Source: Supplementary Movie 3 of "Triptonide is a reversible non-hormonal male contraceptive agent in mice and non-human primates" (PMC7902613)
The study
The authors give triptonide, a compound purified from a Chinese herb, by mouth once a day to adult male mice and monkeys, then examine sperm shape, movement and counts, fertility, and general health. Other movies show sperm from vehicle-treated animals, from other treatment lengths, and after treatment stopped.

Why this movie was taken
It belongs to the long-term dosing test in mice. It shows epididymal sperm from C57BL/6J males given 0.8 mg/kg body weight daily for 3 months. The supplement's entry for the 6-month movie also carries the stray words "Movie 3", so the treatment length is slightly uncertain. There is one greyscale panel of a sperm sample, apparently phase contrast, with no fluorescent marker named. The file has 281 frames; frame interval and scale are not given, and no clock or scale bar is visible in the two frames seen.

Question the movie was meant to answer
What do sperm from males on this long treatment look like, and how, if at all, do they move?

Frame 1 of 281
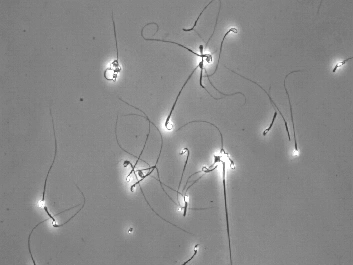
These are epididymal sperm from a male dosed with triptonide, and many look misassembled at the head and neck. A normal mouse sperm carries a flat, hooked head, joined at the neck to a midpiece wrapped in mitochondria, then a long, thin principal piece. Dynein motors slide the microtubules of the axoneme inside the flagellum, and the resulting bending waves drive the cell forward. This shape is built during spermiogenesis in the testis, when the nucleus condenses and most of the cytoplasm is stripped away; the epididymis then confers the capacity to swim. The movie tests whether cells made under long dosing can still beat and progress.

Here few heads show a clean hook. Many cells end in a compact, refractile knot or a tight loop where head, neck and anterior midpiece seem folded together, while long tails still extend from several of them. Probably the head is bent back on the midpiece, perhaps bound by retained cytoplasm, as in mice lacking the spermatid protein SPEM1. Thick phase halos hide the detail, so coiling or adhering debris remains possible. Several cells are clustered at their head ends, and one short, thick piece shows no obvious tail, possibly a broken cell. A single frame cannot reveal beating, so motility remains open.

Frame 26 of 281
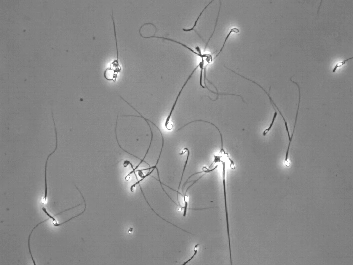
A minority of these sperm still have working flagellar motors, but little of that beating becomes forward travel. Near the long, straight sperm with a blunt front end, a free cell passes strong bends along its principal piece and its tail reverses curvature repeatedly, while its bright, compact head creeps head-first by little more than one head width. Below the upper cluster two thin tails whip into new shapes; one runs up to the hooked-tip cell, which flexes back and forth in place.

Both cells of the lone pair beat, but differently. The upper one bends its long tail and barely shifts, while its partner rocks its short front and looped tail in a steady cycle of about seven frames. One sperm in the tangled group also sends a bow along its flagellum as its looped front turns.

Dynein-driven sliding, and the ATP to power it, therefore persist in these cells. Probably a bent-back head and neck, or attachment to neighbours, wastes the thrust. Most others, including the knotted cell and nearly all of the large lower clump, where only one looped cell changes shape, may be dead, stuck or unable to beat. Without a frame interval, beat frequency in real time stays unknown.

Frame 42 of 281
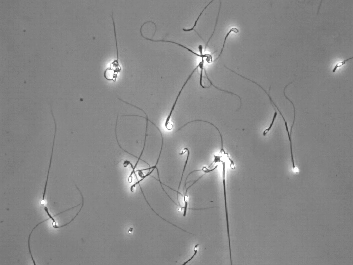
The axonemes that work in this sample keep cycling, but their strokes yield very little travel. The free cell beside the long, straight sperm sends bends down its tail and its head swings from side to side; the cell creeps forward by roughly a head's width, stalls as the head swings back, then advances slightly. That is weak forward swimming, not drift, because the still cells around it hold their places.

Below the upper cluster, the longer beating tail returns to similar shapes about every ten frames here, so dynein activity is still switching rhythmically between sides of the axoneme. The other tail is continuous with the hooked-tip cell, so I counted one motor twice earlier. That cell dips on its own faster cycle of seven to eight frames.

One flagellum in the tangled group near the middle bows deeply, then carries the bow toward its tip while its looped front turns among its companions: a beating cell held in place. The lone pair's partner keeps its seven-frame rocking. Knotted cells remain still, and whether they are dead or mechanically locked is unresolved.

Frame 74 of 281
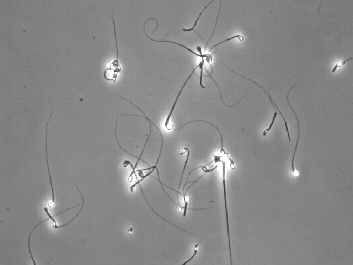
The upper sperm of the lone pair is now clearly motile, yet its beat mostly carries its own head sideways. Successive bends shape its tail, while its compact front swings across the tip of its neighbour and ends about one head width over. Midway through, the bright knot resolves into a small hooked loop with the tail entering from the side, which supports a head folded back at the neck; rolling or focus may expose it. Such a fold would turn thrust into yaw. The partner goes on rocking at seven to eight frames per cycle, much faster than the upper cell's swings, so it is beating rather than being nudged.

The free sperm by the long straight cell still bends its tail and swings its head, gaining only about half a head width. At the upper cluster the hooked-tip cell dips about every eight frames and begins to pivot: its tip lurches by about a head width and its tail swings beneath the cluster toward the far side. The lower tail no longer keeps the ten-frame repeat and beats irregularly. In the tangle, one flagellum bows slightly; the knotted cells stay still.

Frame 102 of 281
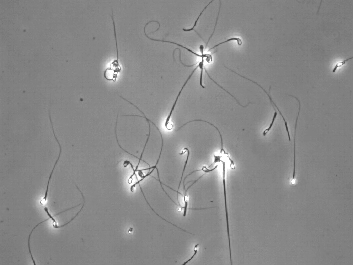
The free sperm beside the long straight cell loses much of its thrust to yaw, then briefly stops making new bends. Its head swings to one side, crosses to the other, then starts back, gaining only about one head width forward. The bright front alternates between a compact knot and a broader, split shape, probably as a folded head and neck rolls. Over the last six or so frames the old bend runs out toward the tail tip while the front half of the tail lies nearly straight and the head hardly moves. Propagation therefore works, but the next bend is late to start.

The upper cell of the lone pair swings away from its neighbour's tip, back toward it, and away again with little net progress. It briefly shows the hooked fold seen earlier, which suggests stable malformation, although focus still contributes.

At the upper cluster, the hooked-tip cell completes its pivot: its thin tail now loops on the opposite side while its tip keeps dipping about every eight frames. The longer lower tail curls and straightens on a slower, different schedule, so two flagella beat independently there. In other studies, tethered mouse sperm often rotate around their attachment site [PMC4354980]. The knotted cells stay still.

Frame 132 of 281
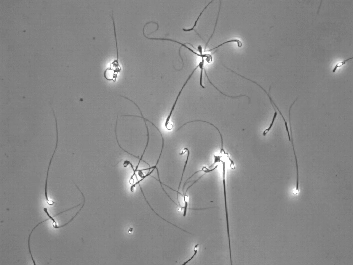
The free sperm starts this interval still in its lapse, then takes one strong stroke that supplies most of its gain of just over one head width. For several frames the front half of the tail is nearly straight and the head barely progresses. A bend then builds close behind the head and turns it nearly side-on; as that bend passes toward the tail, the front straightens and the head moves forward. The tail then stays almost straight behind the head again, and the cell all but stalls. Dynein sliding can thus still produce strong bends, but they are started irregularly, and a malformed head and neck probably diverts much of each stroke into turning. Its tail sweeps across the long straight neighbour, which does not respond and so is probably attached or immotile.

One flagellum in the middle tangle swings through its widest bow so far and recovers, a beating cell held by its companions. At the upper cluster both thin tails keep beating, the hooked-tip cell at seven to eight frames per cycle. The lone pair's upper head again swings sideways without advancing, and the knotted cells remain still.

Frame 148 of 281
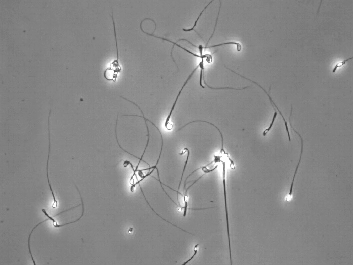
The free sperm beats without a break here, but its propulsion still comes in spurts. Its head turns slightly, then stays almost in place while large bends pass down the tail and curl its thin end; only as a new bend follows does the head lurch obliquely forward, for a total gain of about one head width. The axoneme is therefore working even during this stall, so poor conversion of bending into thrust, probably by the misshapen front, explains it better than a failure to start bends.

At the upper cluster, the hooked-tip cell dips as the thin tail on the opposite side curls, and both recover together about every eight frames. They are probably one cell, driven by its own flagellum. The tail on the other side stays extended and sends smaller bends off its end every five to seven frames, so the two motors do not share a rhythm.

The lone pair's upper head edges toward its neighbour, which keeps rocking at about seven frames per cycle; the knotted cells stay still.

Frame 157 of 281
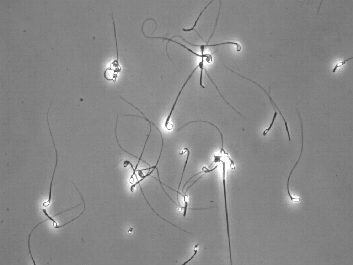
The free sperm is starting a new stroke near its head, and the force turns its front more than it advances the cell. The earlier bend runs down the tail and off its tip while an opposite bend builds close behind the head. As that second bend deepens, the compact bright front resolves into an elongated piece lying almost crosswise to the tail, shifting about a head width sideways. This supports a folded head and neck being swung by the flagellum, though rolling could also expose it.

The lone pair's upper cell behaves similarly: its head moves across the front tip of its neighbour and again shows a side-attached hook. The neighbour completes a rocking cycle of its own meanwhile.

At the upper cluster, the lower tail folds into a deep loop, then the bend unrolls to its tip, leaving it nearly straight. The hooked-tip cell dips and recovers once as the opposite tail curls, consistent with one cell. A tail with a coiled end also flexes there, as it did before the hooked-tip cell's tail swung over to it, so it is probably beating weakly. Knotted cells stay still.

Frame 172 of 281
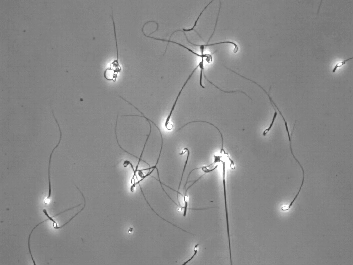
The free sperm completes roughly half a beat cycle, and its thrust again comes in one short phase before turning takes over. The bend behind its head runs down the tail; as the tail nearly straightens, the head moves forward by about one head width. An opposite bend then builds close to the head, which stops advancing and is carried sideways by about two head widths. Its bright front, which had pointed crosswise to one side, narrows and then reappears crosswise to the other. This near mirror image suggests both directions of dynein-driven sliding still work, with the head either swung passively or rolled; normal mouse sperm attempt a roll with each beat [PMC4354980]. The immotile neighbour's tip stays put as the tail brushes it.

The lone pair's upper head swings out and back, ending slightly farther from its neighbour, which rocks through two cycles of its own. At the upper cluster, the lower tail stays straight, then bends strongly, without a fixed repeat; the hooked-tip cell dips about twice. One tangled flagellum bows and recovers. The knotted cells remain still.

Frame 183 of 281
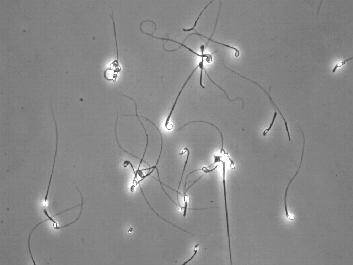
The free sperm's axoneme has reversed its bend again, returning the cell to roughly the pose it held about 26 frames ago, so a full beat probably takes about that long in this movie. Thrust comes first: as the bend behind the head travels tailward and the front half of the tail straightens, the head gains nearly a head width. It then almost stops while an opposite bend builds close to it, carrying it sideways. The bright front turns from crosswise on one side to crosswise on the other, again fitting a passively swung, folded head. Its tail now slips clear of the straight neighbour's tip, so they were not bound together.

At the upper cluster, the hooked tip dips as the opposite tail coils, and one continuous flagellum can now be traced between them, strengthening the one-cell reading. The lower tail passes a bend to its end without freeing the cluster, and a tangled flagellum also bends. The lone pair's upper head swings toward its neighbour; the knotted cells stay still.

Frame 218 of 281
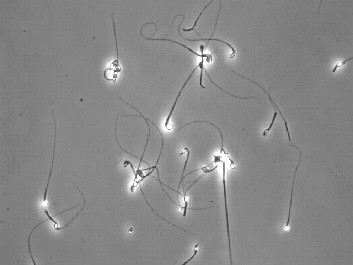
The free sperm's axoneme again loses its regular alternation: bends start strongly, lapse, then restart. As the left-over bend behind the head runs tailward, the head gains over half its width; the front half of the tail then stays nearly straight for about fifteen frames and the head all but stalls. A fresh opposite bend next forms near the head, turns the bright front crosswise, and grows as it moves down the tail, bringing a similar gain, before the front straightens once more. Delayed bend initiation therefore limits this cell as well as poor thrust, and the 26-frame beat does not hold. Falling ATP or altered dynein control could explain the delay; the movie cannot separate them.

At the upper cluster, the lower tail folds and extends twice, about 17 frames apart. The hooked-tip cell keeps its seven- to eight-frame dips while it pivots further: its thin tail climbs away from the coiled-tail cell and re-forms its loop beside the short cell above. One tangled flagellum still bends, the lone pair's upper cell flexes without advancing while its partner keeps rocking, and the knotted cells remain still.

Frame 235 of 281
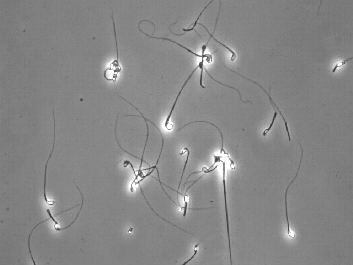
The free sperm again pauses before starting a bend close to its head, and nearly all its thrust comes once that bend leaves. The old bend runs off the tail tip and the tail briefly straightens; a broad curve follows while the head moves slightly sideways. A sharp opposite bend then forms near the head and turns the front crosswise. As it travels tailward, the head lurches obliquely forward by about two-thirds of a head width. This repeats the delayed initiation seen before, so control of dynein switching may be impaired, though propagation works.

The lone pair's upper cell also builds a bend near its head, but only swings its hooked front sideways. At the upper cluster, the lower tail folds deeply and passes the fold to its tip, while the hooked-tip cell returns to similar poses after about eight frames, supporting that rhythm. In the large lower clump, one looped cell changes shape slightly; whether it beats or is nudged is unclear. Knotted cells stay still.

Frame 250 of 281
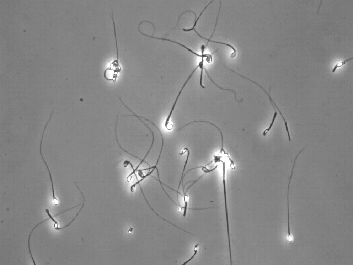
One tangled sperm makes another wide stroke, as large as its biggest earlier one, showing that its motor works while its companions hold it. Its flagellum straightens, then bows increasingly to one side as its base swings away from the crowded heads, exposing a looped front end beside a second dark loop that stays behind. The two are therefore separable, and the swinging front probably carries the same folded head and neck, although rolling could help expose it.

The free sperm gains about half a head width as its old bend runs tailward, then all but halts with the front of its tail nearly straight. No strong new bend has formed by the end, another of its repeated lapses, again pointing to faulty bend initiation.

The lone pair's upper cell propagates bends, but its head only moves sideways about one head width. At the upper cluster, the hooked-tip cell repeats its poses every seven to eight frames, while the lower tail completes one fold-and-extend cycle in about fifteen. Knotted cells stay still.

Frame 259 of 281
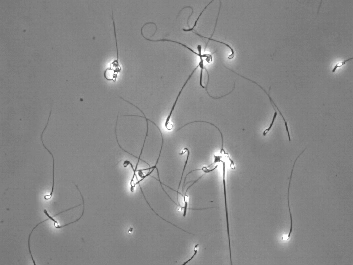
The free sperm ends its lapse by starting a new bend close to its head, showing that initiation is delayed rather than lost. For several frames its head hardly moves; the new bend then builds and carries the bright front about half a head width sideways, with no clear forward gain. That fits the earlier pattern in which thrust comes only once a bend travels tailward, a phase not reached here.

The lone pair's upper cell nearly straightens its tail, then sharply bends it behind the head. Its front swings sideways by most of a head width, draws slightly back, and opens into a hooked loop with the tail entering from the side, again supporting a folded head and neck.

The beating tangled sperm loses its bow as its front slides back against the second loop, still held. At the upper cluster the lower tail unrolls, then abruptly folds, while the hooked-tip cell keeps roughly its seven-frame repeat. The two do not move in step, and neither swims off. Knotted cells stay still.

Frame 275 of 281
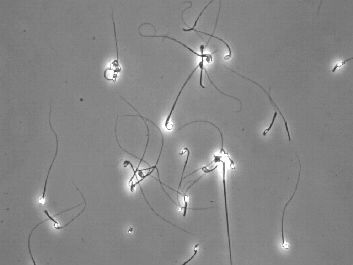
The free sperm now turns its delayed bend into thrust, gaining about one head width. Its head first swings sideways; as the bend leaves the neck, the front tips obliquely forward with its crosswise shape exposed. Later the bend runs tailward, but the head only creeps while the front half of the tail nearly straightens. An opposite bend then appears beside the head, so initiation lapses here too, but more briefly.

The lone pair's upper cell swings sideways, then edges obliquely toward its neighbour's tip as its tail straightens, so its beat can yield a little advance. Its hooked loop closes into a compact bright knot, probably by rolling. The neighbour keeps its own cycle of about seven frames.

At the upper cluster, the lower tail repeats three successive poses ten to eleven frames apart, so that rhythm does occur, though intermittently. The hooked-tip cell's tail keeps its eight-frame repeat. Separate rhythms indicate independently driven axonemes. The hooked-tip cell now lies beside the cluster's bright centre with its tail across the short cell above, so it is probably held loosely at its front rather than by that centre. A thin tail in the large clump straightens slightly; knotted cells stay still.

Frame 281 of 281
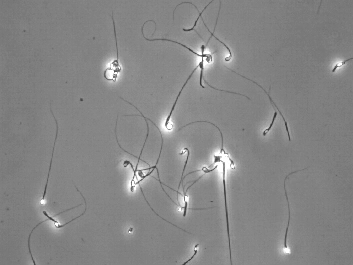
The free sperm carries its bend to the tail tip and immediately follows it with an opposite one, so this lapse in initiation has ended. As the bend travels it sharpens almost to a right angle near the end of the tail, while the head gains just over half its width and hardly swings. Propagation is intact, but even this cleaner stroke gives little travel; over the whole movie the cell has advanced by about its own length.

The lone pair's upper cell passes its bend tailward, straightening behind while its head barely moves, and its partner rocks on. At the upper cluster, the lower tail unrolls and starts a new bend near its base; the hooked tip dips slightly and recovers. One thin tail in the large clump bows between fixed ends while its neighbours stay still, favouring active beating over nudging.

The knotted cells never moved. Overall, the sample contains mostly deformed sperm, a few with working flagella, of which only the free cell makes slow, uneven headway; without untreated cells here, the movie alone cannot assign the cause.

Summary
Sperm swim when dynein slides axonemal microtubules and bends travel tailward, driving the streamlined head forward. Here most cells carry compact, looped or side-hooked fronts, probably heads folded back at the neck, and most stay still from frame 1 to 281. A few flagella work throughout. The free sperm progresses head-first by roughly its own length over the movie, in spurts: bends form near the head and swing it sideways, then give thrust as they run tailward (frames 148-183). From about frame 96 its new bends repeatedly start late, with the front of the tail nearly straight around frames 96-110, 123-131, 189-205, 214-230 and 240-251. In the lone pair, the upper cell swings slowly and ends almost where it began, while its partner rocks in place about every seven frames from start to finish. One tangled sperm bows and recovers throughout (widest near frames 114 and 248). At the upper cluster the hooked-tip cell dips every seven to eight frames while pivoting: its tail lies below the cluster at frame 1, crosses under it by about 74, is on the opposite side by 102 and above it by 235-281. The lower tail there beats independently and irregularly. Times are frame numbers because the interval is unknown.

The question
The movie answers this partly. Sperm from this treatment mostly look deformed at the head and neck (frame 1), with a side-attached front exposed on beating cells (frames 153-157, 172, 235). Most do not move. A minority, at least six cells, beat but usually swing sideways or rock in place; only one makes sustained headway, slow and uneven (compare frames 1, 102, 172, 235 and 281). In the paper's vehicle movie (4 weeks of vehicle, so not matched for length), heads are dark and sickle-shaped and most flagella in view beat vigorously; the 6-month treated movie resembles this one. That comparison fits a treatment effect, but single fields without scale or frame interval cannot give speed, percentages or viability, and cannot prove the cause. The uncertain treatment length also remains.

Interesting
First, the free sperm's bends travel to the tail tip but sometimes start late. This could mean altered dynein switching, low ATP or abnormal neck mechanics. I am fairly sure of the lapses and unsure of the cause. High-speed imaging of treated and vehicle sperm, with ATP assays and demembranated sperm reactivated with ATP, would separate these.

Second, working cells keep different rhythms in the same drop: about seven frames for the lone pair's partner, seven to eight for the hooked-tip cell, and slower, variable strokes for the free sperm. The two fast cells are steady and stay in place, so they may carry a different load or have a different energy supply. I am sure the rhythms differ at the recorded frame rate; true frequencies could still be aliased. Faster recording of many free and tethered cells would test it.

Third, several cells meet at their head ends, and the hooked-tip cell turns about its front. Normal mouse sperm also attach loosely to glass or to each other and rotate about the attachment [PMC4354980], so this need not be a treatment effect. Retained cytoplasm or altered surface proteins could add stickiness. I am fairly sure of the clustering and unsure of adhesion. Electron microscopy, viability dyes and gentle flow, compared with controls, would help.

